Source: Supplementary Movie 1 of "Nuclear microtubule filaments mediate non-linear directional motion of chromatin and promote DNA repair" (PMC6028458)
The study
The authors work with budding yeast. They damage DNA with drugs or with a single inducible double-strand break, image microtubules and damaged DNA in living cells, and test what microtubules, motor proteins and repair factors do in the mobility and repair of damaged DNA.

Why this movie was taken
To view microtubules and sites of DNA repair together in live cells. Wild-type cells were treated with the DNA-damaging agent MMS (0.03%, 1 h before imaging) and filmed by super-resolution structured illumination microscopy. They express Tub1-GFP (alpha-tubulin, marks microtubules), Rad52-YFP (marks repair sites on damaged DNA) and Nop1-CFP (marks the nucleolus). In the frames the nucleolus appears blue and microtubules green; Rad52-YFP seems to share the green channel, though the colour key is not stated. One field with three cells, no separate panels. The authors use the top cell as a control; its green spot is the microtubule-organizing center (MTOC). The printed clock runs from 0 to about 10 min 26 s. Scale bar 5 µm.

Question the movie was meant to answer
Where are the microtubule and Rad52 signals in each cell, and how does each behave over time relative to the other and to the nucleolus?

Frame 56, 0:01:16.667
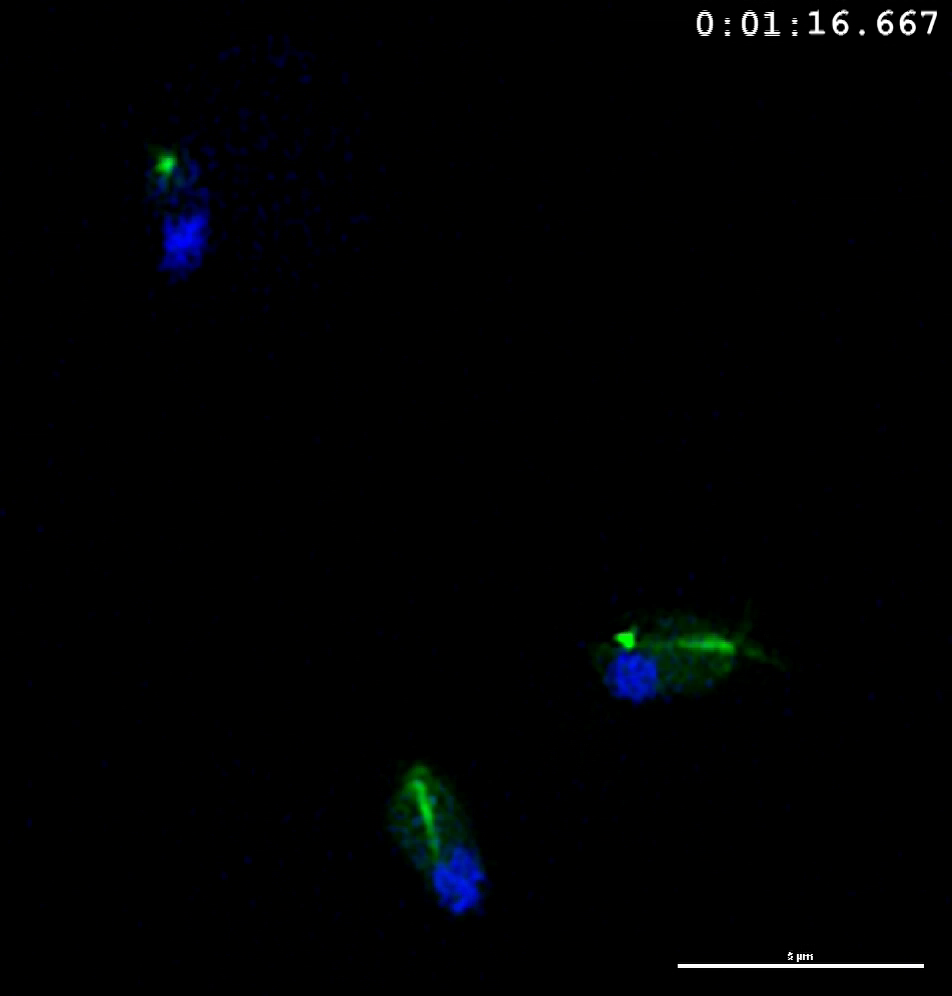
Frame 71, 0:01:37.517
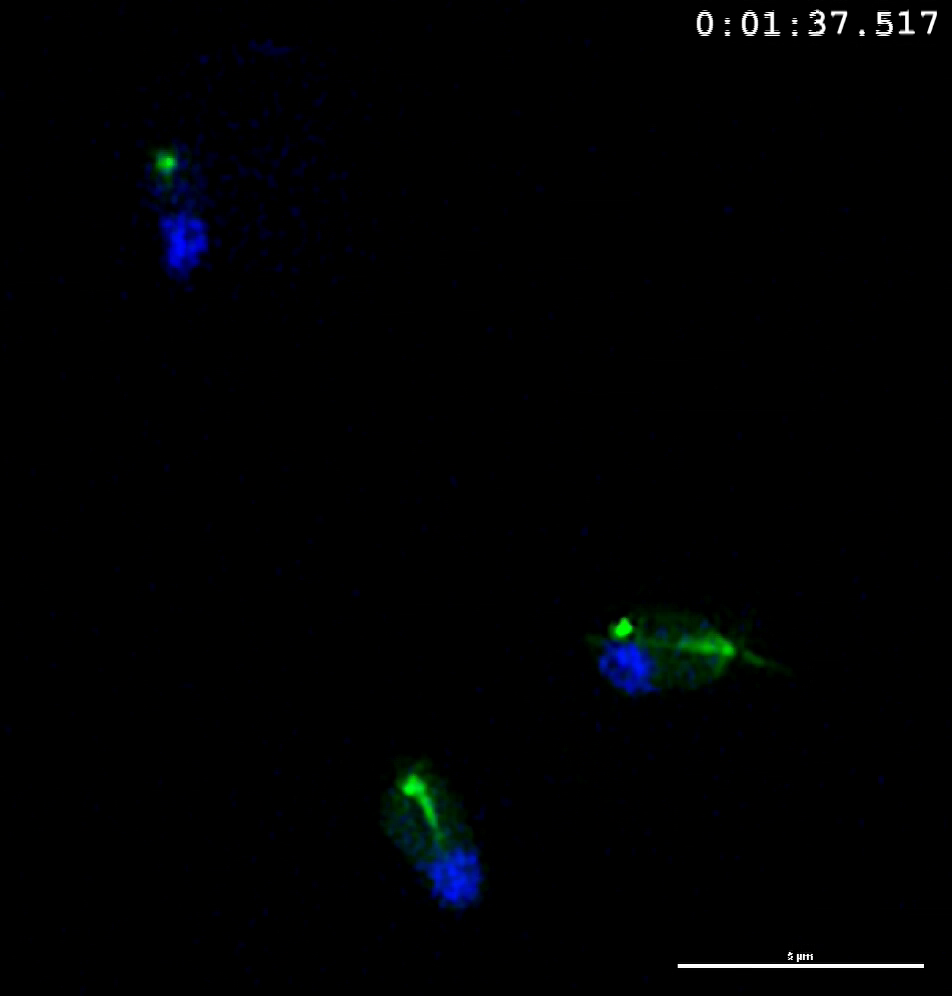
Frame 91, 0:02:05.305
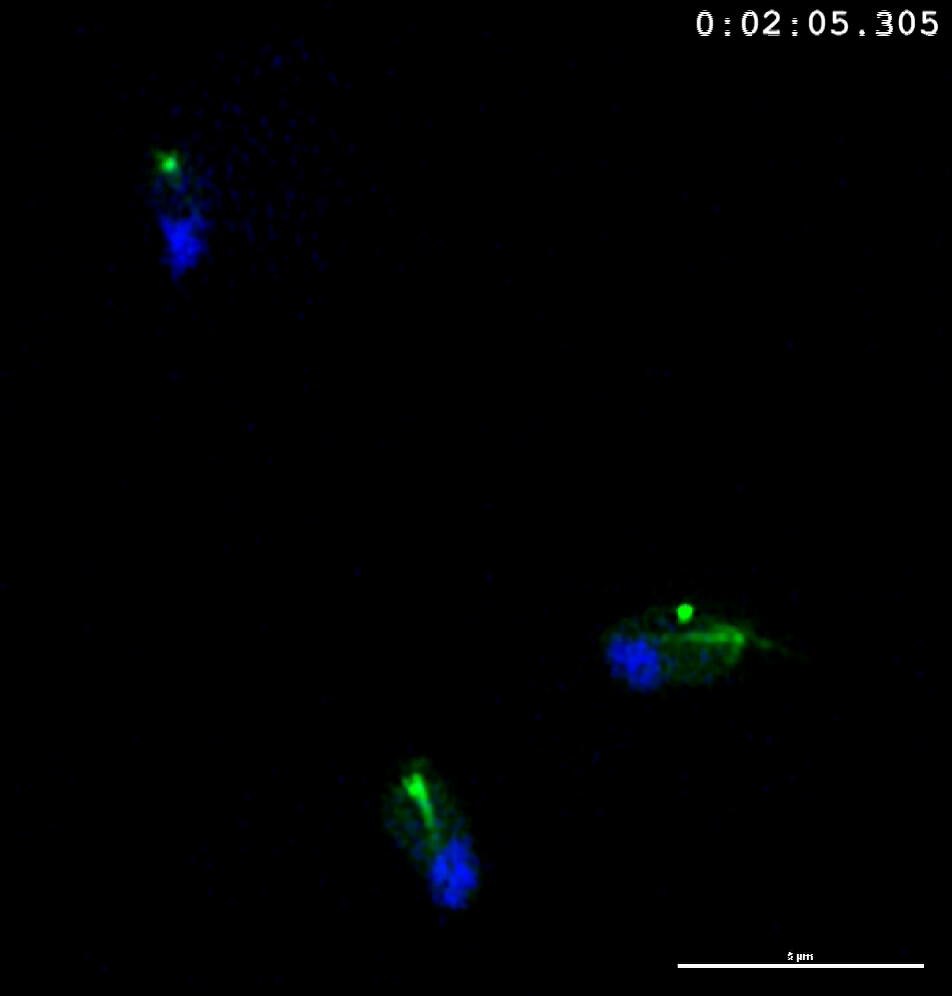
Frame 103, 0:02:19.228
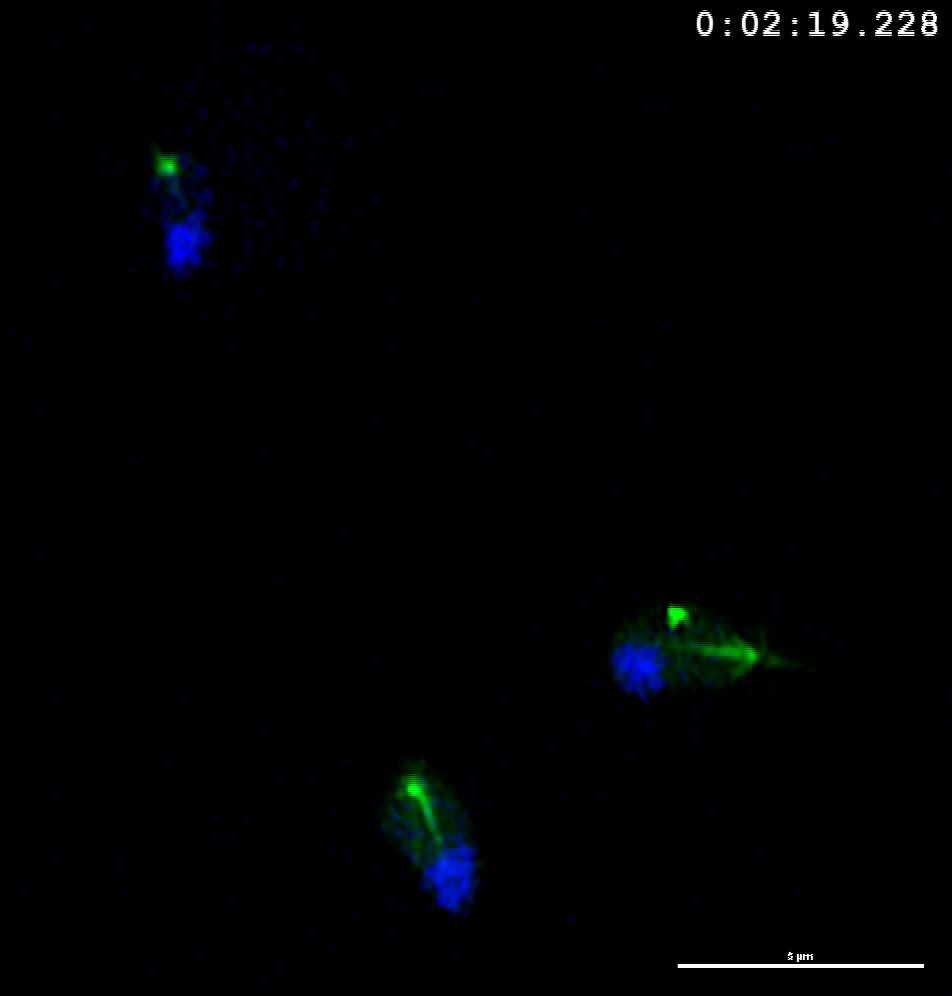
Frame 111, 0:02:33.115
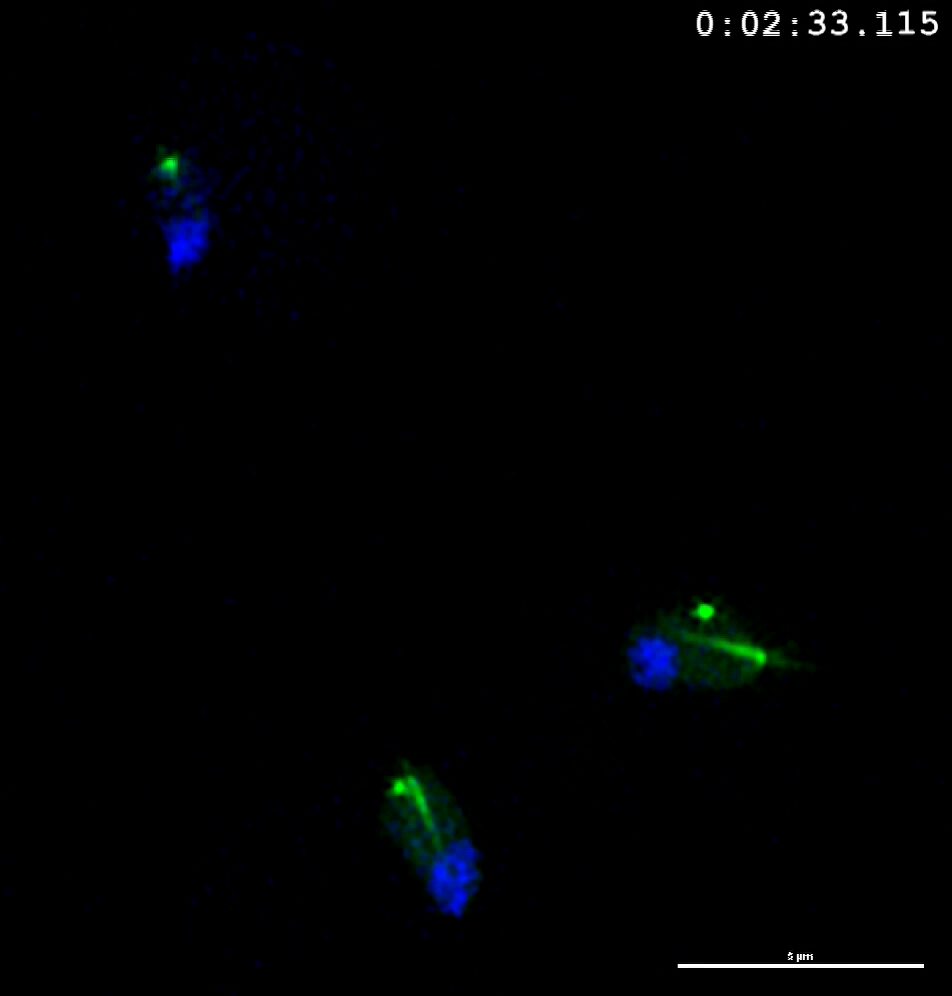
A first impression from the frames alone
The nucleus advances MTOC-first as an outward microtubule shortens with its far tip nearly fixed. From about 77-98 s the outward microtubule is long and the nucleus lies farthest from its tip. By 209 s the MTOC end and nucleolus have moved roughly 0.9 µm toward that side while the visible outward tip stays within about 0.4 µm, so the pole-to-tip length falls. The nucleus later drifts back and an outward microtubule is longer again around 408-429 s. The control nucleus hardly moves. Established: yeast cytoplasmic microtubules captured at the cortex can pull the nucleus as they shorten. Inference: this may be cortical capture-shrinkage acting on a damaged nucleus, moving the repair site with it; it could account for the shared focus and nucleolus shifts at 146-209 s. The notes treat pole swings locally and do not connect microtubule length to whole-nucleus travel.

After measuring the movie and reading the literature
Damaged yeast nucleus travels as outer microtubule shortens
In one of three filmed yeast cells the nucleus moved almost a micrometre while a microtubule outside it, pointing the way it went, became shorter, but this happened in only one of two shortening episodes and the far tip moved too, so the movie cannot show that shortening pulled the nucleus.

The cause of this movement cannot be settled from the movie. Z-stacks, a cortex marker, motor mutants and undamaged cells are all missing, and the one internal repeat went against the claim: when the outside microtubule shortened a second time, after about 450 s, the nucleus did not advance. The case rests on 1 of 3 cells and 1 of 2 shortening episodes.

A budding yeast nucleus hangs from its microtubule-organizing center (MTOC), which sends microtubules into the nucleus and out into the cytoplasm. The authors followed the inside filament and a Rad52 repair focus. The first reader proposed that an outside microtubule pulled the right-hand nucleus by shortening from a nearly fixed tip.

The nuclear travel is real. Between about 100 and 210 s the nucleolus moved 0.87 µm and the MTOC end about 1.1 µm. Over equal times the bottom and top nuclei moved at most 0.30 and 0.11 µm, and a faint edge beside the vacuole of the same cell stayed put.

The outside microtubule can be seen from about 70 to 200 s. Its visible length fell by 0.46 µm, ending near the value that blur alone gives. Its tip was not fixed: it moved 0.47-0.60 µm over the event, mostly in the first half with the MTOC; in the second half it was nearly still while the MTOC advanced 0.36 µm.

A cortical pull, sliding first and shortening second, is the leading reading because the nucleus passed its earlier position. Release after pushing remains possible, since the MTOC had receded as the tip crept out. So does unrelated movement with the filament tilting out of focus.

The Rad52 focus travelled with the nucleus from 118 to 160 s (0.59 and 0.50 µm), but from 181 to 209 s it moved 0.90 µm against the nucleolus's 0.27. Nuclear motion therefore makes up part, not all, of its track.

The source paper shows this cell in Fig. 2b, Supplementary Fig. 2 and, as a focus track, Fig. 3f,g. The crops hide nuclear travel, the outside tail is unlabelled, and the text reports only MTOC movement around the nuclear edge. Capture-shrinkage and sliding are known in budding yeast (PMC6080947). What remains new is one example in a cell with a repair focus; no link to damage is shown.

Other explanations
1. Pushing, then release (about 20%). FOR: before the event the pole receded (-0.18 µm/min) while the tip crept outward (+0.12 µm/min); a second filament at the left end near 77-111 s could push back. AGAINST: the nucleus passed its earlier position by about 20 px, 0.4 µm, which release alone does not predict.

2. Lateral sliding followed by shortening (about 15%, counted within cortical pull). FOR: tip carried forward at first. AGAINST: no microtubule is seen running along the cortex.

3. Unrelated nuclear movement, with the apparent shortening due to tilt, focus or the detection floor (about 30%). FOR: filament dim, sharpness varies, final length at the 0.55 µm floor, no z-stack, and the second shortening did not go with advance. AGAINST: length was already falling above the floor at 132-153 s (-0.15 µm [-0.28,-0.01]), and the filament is visible in many consecutive images.

4. Stage or whole-cell movement (under 5%). AGAINST: a check. The arc's inward shift is after the event.

5. A damage-induced response: untested. All 3 cells had MMS; 2 of 3 hardly moved, including the bottom cell with a repair focus.

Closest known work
Nearest opened: PMC6080947 (passages). Budding yeast cortical dynein moves spindle and nucleus by end capture-shrinkage or lateral sliding, also in hydroxyurea-arrested cells; its introduction cites an early Bim1/Bud6/Kip3 capture-shrinkage path moving the SPB to the incipient bud site (Ten Hoopen 2012, not opened). Same: pole moves as an outward microtubule shortens. Differs: mutants, cortical markers and bud-directed spindles there; here one wild-type MMS-treated cell without them.

PMC3983083 (opened, passages): astral microtubules pivot, find the cortex and pull the spindle; mitotic, no damage.

PMC9266319 and PMC5869915 (opened, passages): reviews in which cytoplasmic microtubules 'poke' the nucleus and mobilize damaged DNA; models, not this event.

PMC10281266 (abstract only): Kar3-Vik1 and microtubule catastrophe in S phase; a lead only.

Left as new: one example in a cell that also has an intranuclear filament and a repair focus, and the measured share of focus motion that is nuclear motion.

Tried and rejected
The first pole tracker failed and was replaced. Ridge-only tip tracing was too gappy image by image, so four intensity thresholds with bootstraps were used. Correlations of length with position or velocity were not used as proof because length contains pole position; in the second half of the movie length and position correlate with the opposite sign (r=+0.46 against -0.76). Brightest-pixel focus tracking jumps to the bar in images 13, 16 and 24, which were left out. Drift and whole-cell movement were tested and rejected for the event. The cell-edge arc is visible only late. Withdrawn from my first draft: that the focus travels with the nucleus through the event; from 181 to 209 s it moved mostly on its own. Ten searches found no report of this event.

